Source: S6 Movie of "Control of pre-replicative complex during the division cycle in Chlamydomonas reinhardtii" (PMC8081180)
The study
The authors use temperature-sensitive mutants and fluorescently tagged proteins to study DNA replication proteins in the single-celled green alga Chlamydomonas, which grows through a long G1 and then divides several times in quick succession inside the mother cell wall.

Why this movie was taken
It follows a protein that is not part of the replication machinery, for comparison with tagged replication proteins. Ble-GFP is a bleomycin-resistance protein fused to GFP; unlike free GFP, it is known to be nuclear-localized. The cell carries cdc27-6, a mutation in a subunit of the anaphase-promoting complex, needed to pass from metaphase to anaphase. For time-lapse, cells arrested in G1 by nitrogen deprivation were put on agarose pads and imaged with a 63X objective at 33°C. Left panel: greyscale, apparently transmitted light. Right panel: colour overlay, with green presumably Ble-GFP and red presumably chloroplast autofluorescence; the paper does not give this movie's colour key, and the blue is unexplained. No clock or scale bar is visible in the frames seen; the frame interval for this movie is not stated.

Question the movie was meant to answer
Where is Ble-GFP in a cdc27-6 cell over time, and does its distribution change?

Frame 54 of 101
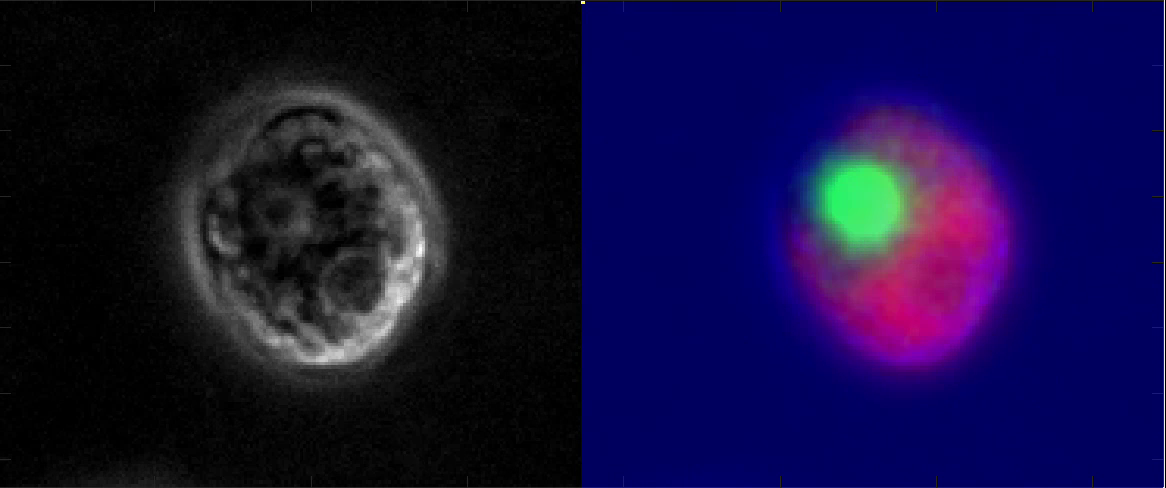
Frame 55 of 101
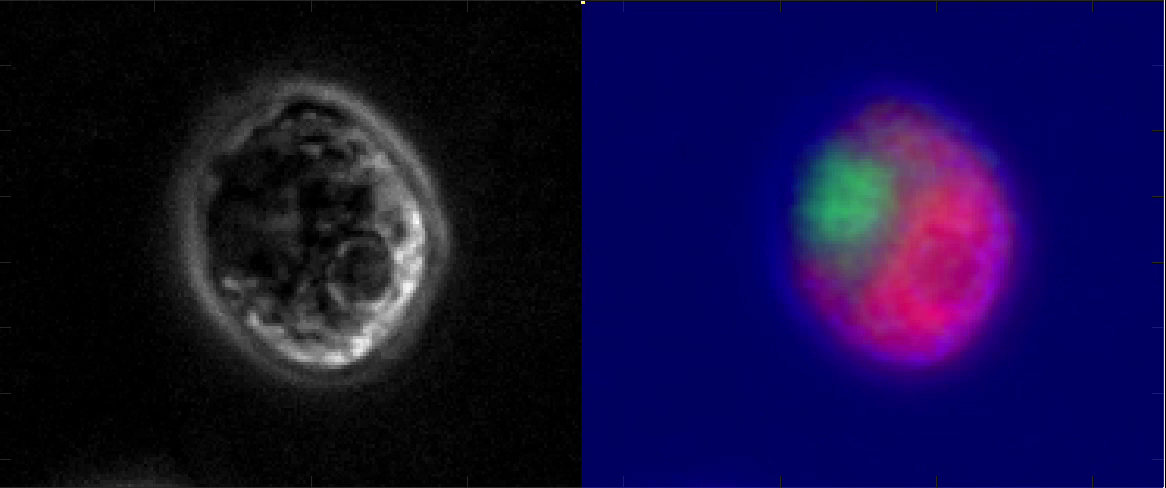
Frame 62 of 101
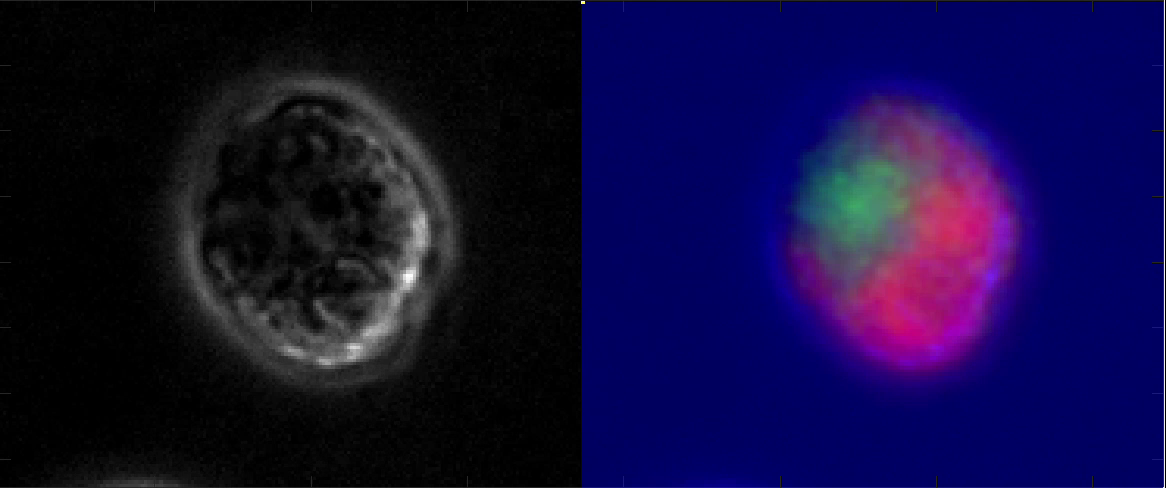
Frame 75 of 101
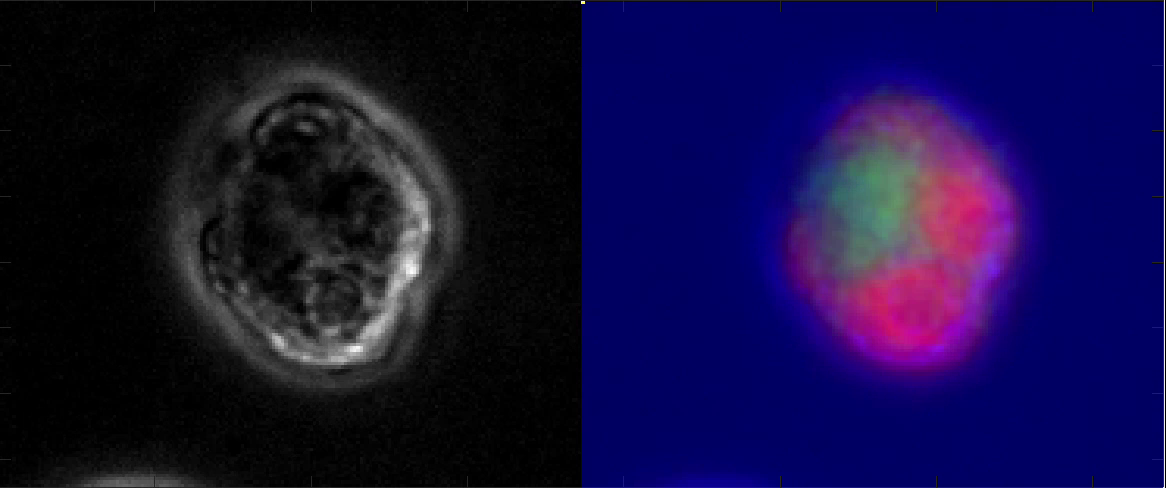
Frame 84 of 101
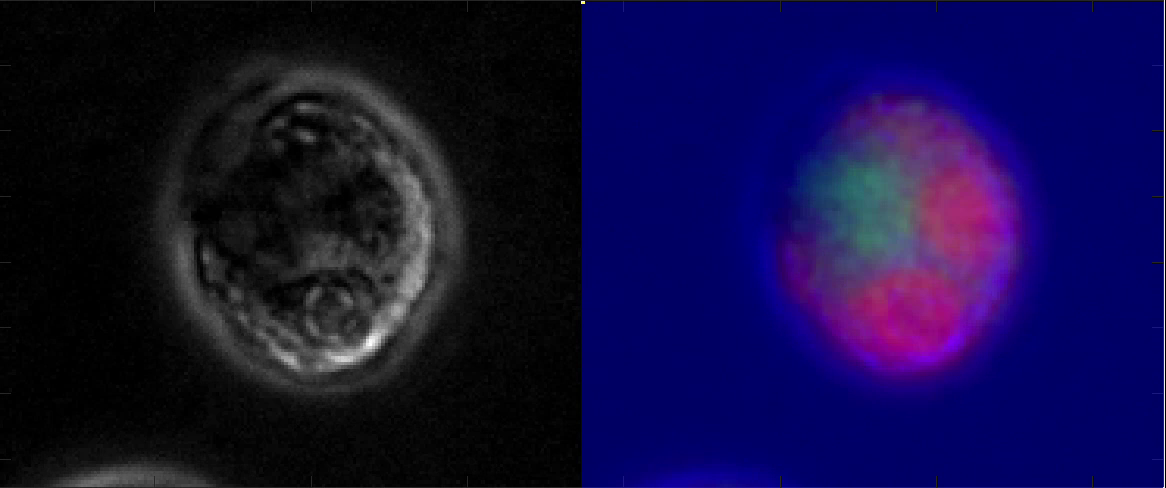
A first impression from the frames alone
Ble-GFP loses its sharp nuclear confinement in one frame and never regains it. Frames: Ble-GFP is a bright, round, sharply bounded body at frame 54, a dim soft-edged patch at frame 55, and stays one broad patch to frame 101. Earlier dips recovered (for example frame 15, full again by 18); this one does not. Knowledge: APC loss should stop mitosis before anaphase, and the Chlamydomonas envelope opens at its poles in mitosis. Inference: the block holds the nucleus in a permeable state, so a resident protein with no replication role stays released. This makes loss of nuclear signal in APC-blocked cells a poor sign of regulation specific to replication proteins. It probably answers the movie's own question, so it is important but not wholly unexpected.

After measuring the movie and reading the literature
Blocked algal cell's nucleus leaks GFP and stays leaky
In one algal cell carrying a mutation that blocks the end of mitosis, a fluorescent protein normally held in the nucleus spreads out within one frame and does not gather again in the remaining 46 frames, as the source paper already reports and explains by loss of nuclear integrity.

What cannot be tested comes first. The movie is one cell in one plane with no marker for DNA, spindle or envelope, and the nucleus is near display saturation. There is no second Ble-GFP cdc27-6 cell. Mitotic stage and the route out of the nucleus are therefore inferred.

What is seen is clear. Ble-GFP fills a sharp round nucleus to frame 54. In frame 55 it is dim and soft-edged, and in 47 of 47 remaining frames it does not gather again. The brightest 3,500 green pixels average 236 at frame 54, 150 at 55 and never exceed 153 later. The edge widens from 25 to 40-45 pixels, and the green-only view shows a disc become a haze.

Some measurements go the other way. The cell shifts at frames 52-56, and the patch moves. Summed green drops by about a fifth at 55, partly returns, and falls further late, when red falls too. The half-maximum area grows only from frame 56, and green stays out of the chloroplast area. A change of focus is thus unlikely but not excluded, although the transmitted-light panel shows no jump in sharpness.

The other movies fit, one cell each. Wild-type Ble-GFP spreads and recovers in 2 of 2 events. MCM4-Venus in cdc27-6 is compact to frame 15, then diffuse to frame 200. In 2 of 2 mutants lacking CDKB1 or cyclin B activity no lasting spread occurs in any frame measured; the short dips there are dimming of the whole green display. In wild-type MCM4-Venus, recovery follows frame 18, but the movie ends during the last dispersal.

The best explanation is that entry into mitosis ends nuclear retention and the APC block prevents its return. The paper's Figure 5B supports this: fixed cdc27-6 cells with spindles have diffuse MCM6. Whether open fenestrae, altered pores or changed transport is responsible is untested.

None of it is new. The paper says of this movie that Ble-GFP diffused from the nucleus on arrest and 'failed to re-concentrate', and concludes that this is a general loss of nuclear integrity, not specific to replication proteins. Figure 6D shows the MCM4 parallel and Figure 10 draws a dotted mitotic nucleus. Independently, Volvox YFP:NLS leaves the nucleus in early mitosis within about 5 minutes without envelope breakdown. The reader's observation holds for this cell; its inference is the authors' own, and its frame-15 'dip' is only 9%.

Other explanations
1) Nucleus leaves the focal plane: about 7%. For: the cell shifts at 52-56, the patch moves, summed green drops about 20% at 55. Against: left-panel sharpness has no jump, red hardly changes, the patch spreads from 56 on, and it lasts 47 frames. Not excluded without z-stacks. 2) Rupture or dying cell: about 6%. For: restrictive 33 C, late fall in green and red. Against: red chloroplast signal largely persists, no visible lysis, and wild type does the same reversibly. 3) Degradation or bleaching: may explain the late decline (22.1 to 15.5), not the one-frame loss of sharpness; it could contribute to the drop at 55. 4) Changed pores or transport without fenestrae (as in Dictyostelium): a route within the best explanation that these data cannot separate. 5) Display rescaling: real in S2-S4 single frames (S2 17, S3 247, S4 35), so it had to be taken seriously; against it here, blue and red stay steady at 54-55 and the change in shape lasts.

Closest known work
Nearest is the source itself, PMC8081180 (opened): same movie, observation, explanation and conclusion; left over are only my numbers, the saturation and the late dimming. Nearest independent: PMC9026201, Volvox (opened): YFP:NLS moves from nucleus to cytosol at the start of embryonic mitosis within about 5 min, without envelope breakdown, called temporary loss of nuclear identity; it differs in being a related alga in normal divisions, with no APC block in the passages read. PMC9448001 (opened in passages): same cdc27-6 block with CYCB1-GFP, about cyclin persistence; no Ble-GFP passage found. PMC8834467, Dictyostelium (opened in passages): free diffusion in semi-closed mitosis with partial pore disassembly. PMC4735346, fission yeast (not opened; abstract opening only): virtual nuclear envelope breakdown.

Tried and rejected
Splice or blur at 54-55. Display rescaling at 55, although found in other movies. Complete loss by degradation at the step (most green remains). Frame 15 as an earlier release (9% dip). Brief releases in S3/S4: every frame measured; dips at S3 4 (too faint to use), S3 247 and S4 35 are display or exposure dimming, not clear spread. S2 frame 17 must not be counted as the release: its near-zero green is display scaling; the real change is at 15-16. S1 frames 2 and 4 were flagged but show two spots, i.e. dividing nuclei, not lasting spread. Green-red correlation gave no support.

